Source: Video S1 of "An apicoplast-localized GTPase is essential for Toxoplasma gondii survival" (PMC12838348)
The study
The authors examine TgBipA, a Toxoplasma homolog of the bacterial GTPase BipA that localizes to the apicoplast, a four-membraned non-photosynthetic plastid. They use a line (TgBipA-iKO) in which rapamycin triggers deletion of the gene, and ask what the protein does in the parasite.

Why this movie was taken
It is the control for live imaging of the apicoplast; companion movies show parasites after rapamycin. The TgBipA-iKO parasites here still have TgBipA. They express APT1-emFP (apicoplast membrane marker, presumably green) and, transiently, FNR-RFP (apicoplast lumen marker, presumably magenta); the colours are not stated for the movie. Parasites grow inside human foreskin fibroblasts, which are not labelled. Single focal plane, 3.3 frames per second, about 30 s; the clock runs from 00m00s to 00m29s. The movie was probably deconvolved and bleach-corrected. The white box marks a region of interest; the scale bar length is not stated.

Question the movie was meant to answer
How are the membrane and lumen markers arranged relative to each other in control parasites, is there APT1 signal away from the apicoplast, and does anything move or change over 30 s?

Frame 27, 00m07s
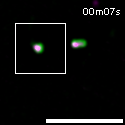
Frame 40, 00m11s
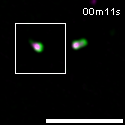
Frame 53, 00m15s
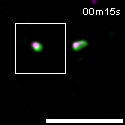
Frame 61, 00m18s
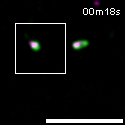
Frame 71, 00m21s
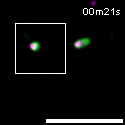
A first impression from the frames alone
The apicoplast tapers twice toward the same APT1 structure, which separates and then lingers nearby. Frames: the boxed apicoplast draws out a point (frames 27-43) with FNR-RFP at its base and a dim APT1 tip. The tip becomes a knob joined by a faint bridge (about 43-49). The bridge is lost by about 51-54, and the body moves and tapers toward the same patch again by 57-61. Knowledge: APT1 is reported in vesicles thought to supply the apicoplast, and apicoplasts elongate through actin and myosin F. Inference: returning to the same partner suggests a tether, a repeated touch-and-release contact, or a thin lumen-poor tubule that is only partly in focus. Membrane could also leave the organelle here rather than arrive. A control organelle making repeated contact with an APT1 carrier is not explained by the background. Faint signal, deconvolution and the single plane limit confidence.

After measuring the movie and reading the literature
A membrane tip separates once from a parasite's apicoplast
In one control Toxoplasma parasite, the plastid called the apicoplast once grows a dim membrane-labelled tip over about 8 seconds, the tip becomes a bead on a faint bridge, and the bridge is lost while a spot stays nearby; one blurred optical slice cannot say whether membrane left the plastid or a vesicle merely touched it and moved off.

What cannot be tested comes first: this is one event, in one of two apicoplasts, in the only control movie. Membrane continuity, depth and the origin of the bead need raw z-stacks, electron microscopy or old-versus-new APT1 label.

What is seen: the boxed apicoplast sends out a dim APT1 tip. Between frames 24 and 48 its faint edge on one side moves from about 0.5 to 0.95 um from the centre while the rest of the outline stays put. From frame 42 the tip is a bead joined to the body; by frame 51 the join is gone. A faint patch, probably the same bead, is detected in most later frames at 0.8-1.2 um. The lumen marker does not enter it.

Is the bridge only blur? With the measured spot width, all 8 measurable bridge frames exceed the prediction for two adjacent objects, while 0 of 54 unbridged frames beside the same apicoplast do, and 0 of 47 frames for the companion's satellite show a bridge. Against this, if the spot were much wider than measured and the body matched at a lower level, 0 of 8 would exceed it. The bridge is probably real signal; it is not proof of continuous membrane, since the film is a deconvolved single slice.

The claimed repeat is weak. In frames 57-63 the body shifts about 0.14 um toward the patch, the bridge passes in 1 of 5 frames, and they do not merge. A tether is unsupported. 'The same structure' is undecided: a low-threshold search finds a very faint patch near the site in 6 of frames 27-41, at a direction 20-30 degrees from the tip, and nothing in a sham sector. That corrects my earlier view that no partner was present, and it counts against pure budding. Signal outside the body also rises again later, so focus changes and no mass balance can be drawn.

The paper mentions only few APT1 vesicles in this control and draws vesicles going from ER to apicoplast. Fig. S4A, which shows this box, could not be opened. Earlier work describes lumen-free APT1 vesicles beside or merging with the organelle and moving away from it. A vesicle or short tubule that docks and leaves is therefore likeliest (about 55%). Outward budding, which the same group wrote in 2023 had never been described and could not be excluded, stays possible at about 15%. What is new is a live record of one bridged separation; its mechanism is untested.

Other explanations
(1) Membrane leaves the organelle (bud or thin tubule that breaks), ~15%. For: tip grows from the body; outside-body APT1 falls from 923 (frames 36-41) to 388 (51-56), leaving ~4% of body signal outside. Against: body signal does not fall (histogram bleach correction may hide this); outside signal rises again to 724 in 61-64, so signal outside is not conserved and focus must change; a faint separate patch persisted in frames 31-39; lab's pulse-chase favours ER origin.
(2) Separate object passing in depth, joined by blur or deconvolution, ~22%. For: single slice, deconvolved; at sigma 2.5 and the stricter match 0 of 8 frames exceed blur; patch fades to level 3-6 and returns. Against: 0 of 54 unbridged frames (14-26, 51-59, 65-100) and 0 of 47 companion frames show a bridge; sigma 2.5 is above the measured 1.37-1.67 range.
(3) Part of a dim standing APT1 compartment moving in and out of focus, ~8%. For: patches recur in one sector and body shape changes. Against: opposite edge barely moves in frames 24-50.
(4) Tether pulling the body: unsupported. Body-bead step correlation 0.37-0.42 (only 6 steps), 0.02-0.13 later; 0.75 late is shared with the companion at 0.81.
(5) Repeated contact with one partner: not shown; second contact passes in 1 of 5 frames and identity is uncertain.

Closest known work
Nearest: PMC10653800 (opened; same lab, 2023). Same: live APT1-EmGFP vesicles, ~1 per interphase parasite, mostly diffusive; new-label vesicles transiently move away from apicoplast/ER; dividing apicoplasts branch, extend, retract. Left as new: a single bridged tip that separates from one apicoplast the authors call interphase, at 3.3 frames/s. It states budding from the apicoplast 'has never been described in the literature' and cannot be excluded.
PMC4219833 (opened in passages): fixed; APT1 vesicles/tubules lacking lumen marker, some very close to or merging with the organelle by immuno-EM; degradation intermediates from apicoplast considered. No direction in time.
PMC3040667 (opened in passages): vesicles or tubules near elongating apicoplasts, label restricted to plastid in interphase; PI3P proposed for fusion.
PMC10726010 (search opening only): plant stromules extend and retract with ER contact.

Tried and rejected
First tracking locked onto the drawn box and was discarded (redone). My earlier statement that no patch existed in frames 27-37 depended on threshold and is withdrawn. Plain blur at measured spot width: rejected in 8 of 8 frames; blur with a much wider spot: not fully rejected. Tether: no specific coupling. Signal transfer from body to bead: uninformative, outside signal not conserved. Knockout movies: untraceable. Literature searches found no live record of apicoplast budding, within openly licensed papers only.

